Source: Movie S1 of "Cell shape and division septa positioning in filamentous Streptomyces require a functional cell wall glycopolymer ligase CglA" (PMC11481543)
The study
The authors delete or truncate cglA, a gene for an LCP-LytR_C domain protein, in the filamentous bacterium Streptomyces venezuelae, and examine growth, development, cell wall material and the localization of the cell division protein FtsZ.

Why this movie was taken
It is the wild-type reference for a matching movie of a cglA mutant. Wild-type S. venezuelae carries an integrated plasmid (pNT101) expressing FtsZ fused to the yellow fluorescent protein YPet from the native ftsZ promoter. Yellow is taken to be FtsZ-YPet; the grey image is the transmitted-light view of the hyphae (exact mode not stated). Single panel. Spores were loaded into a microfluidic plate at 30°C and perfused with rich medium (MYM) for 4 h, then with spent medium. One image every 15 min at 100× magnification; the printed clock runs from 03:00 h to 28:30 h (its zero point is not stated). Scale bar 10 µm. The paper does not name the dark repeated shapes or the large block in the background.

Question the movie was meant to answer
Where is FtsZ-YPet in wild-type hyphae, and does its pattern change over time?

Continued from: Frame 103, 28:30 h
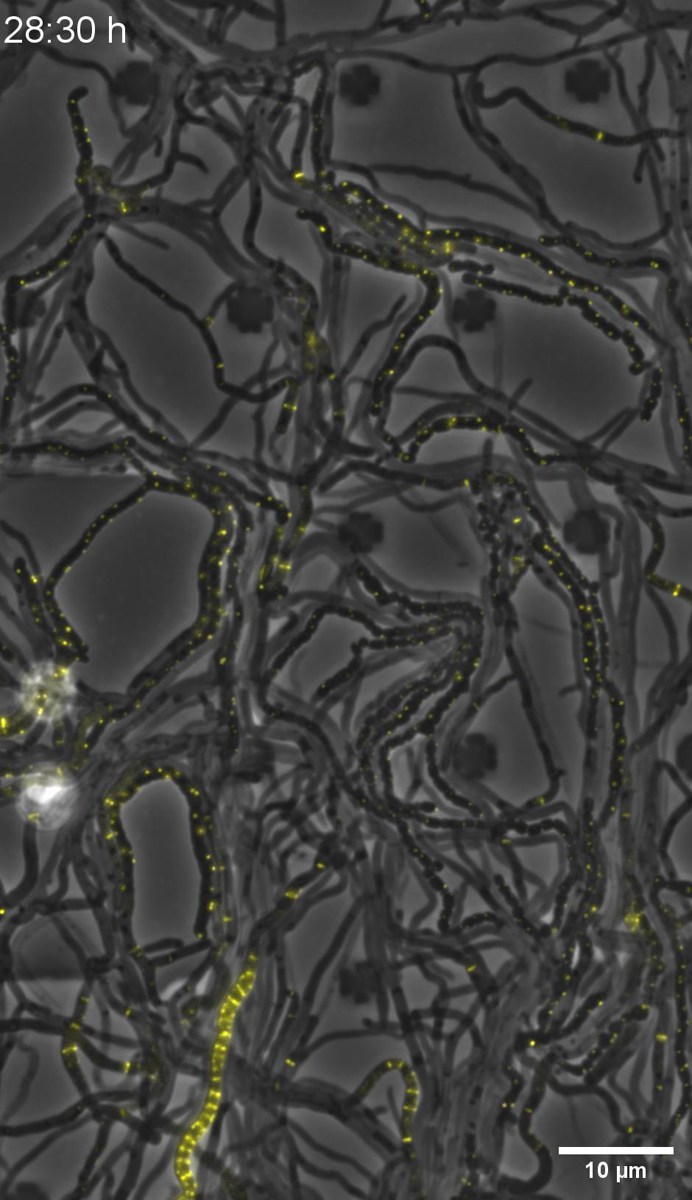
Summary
Wild-type S. venezuelae grows as long hyphae that extend at their tips, and uses FtsZ in two ways. At 03:00 h, sparse FtsZ-YPet bands, probably occasional cross-walls, mark vegetative filaments. These multiply as the mycelium branches. From about 07:30 h, single compartments switch to sporulation: diffuse or irregular FtsZ-YPet rises, then orders within about an hour into ladders with rungs roughly 1.1 µm apart. The rungs thicken in place and, some 1.5-2 h later, shorten into midline spots at similar spacing, consistent with rings constricting as septal wall grows inward.

The switch spreads asynchronously: central hyphae ladder by 11:15 h, upper and block-side ones by about 12-16 h, and a late compartment only after 24:30 h. Growing tips stop as their ladders mature, while other hyphae keep extending. A few compartments fail instead: an older hypha shrinks at 04:00 h and fades after 09:00 h, and a winding one collapses at 17:30 h while still assembling bands. After about 19:30 h, spots are slowly lost and many chains look beaded. Chains part near 16:00 h, 20:00 h and 27:45 h, although free single spores are not clear.

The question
Yes, the pattern changes, and the movie shows this clearly. FtsZ-YPet moves from isolated bands (03:00 h) to regular ladders (08:30-11:15 h), then to midline spots (central hyphae at 15:00 h, most sporulating hyphae by 19:30 h), many of which dim or disappear by 28:30 h. All stages coexist because compartments commit separately; the 15:00 h frame shows sparse bands, full-width rungs and spots together. Sparse bands persist in vegetative hyphae throughout.

Constriction, septum completion and spore release are answered only partly: no wall or membrane marker is present, overlap blurs many hyphae, and bleaching could contribute to dimming. Whether spent medium triggers the switch is untested.

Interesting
1. Neighbouring compartments commit hours apart, with ladders ending abruptly (11:15 h, 28:30 h). Cross-walls may confine the developmental decision. The asynchrony is certain, the cause moderately likely. Test: image a membrane dye with a WhiA/WhiB-dependent reporter, or sever compartments by laser.

2. Some tips extend several micrometres while faint bands form behind them, then stop as rungs sharpen (upper-left hypha, 12:15-14:15 h). Wall synthesis may pass from tip to septa; WhiA activates ftsZ and represses the tip gene filP [PMC3781837]. I am confident of the overlap, less of the mechanism. Test: image DivIVA with FtsZ and pulse a fluorescent D-amino acid.

3. Midline spots outlast constriction by hours: the arched hypha still has some at 28:30 h, about 11 h after they formed. Yet the upper chain parts near 16:00 h, two to three hours after its spots formed, beside a growing tip. FtsZ may linger at nearly closed septa, or slowly degraded aggregates may remain after closure. I am confident of the persistence and the break, unsure of the spots' nature. Test: FRAP on the spots, a membrane marker, and protease mutants.

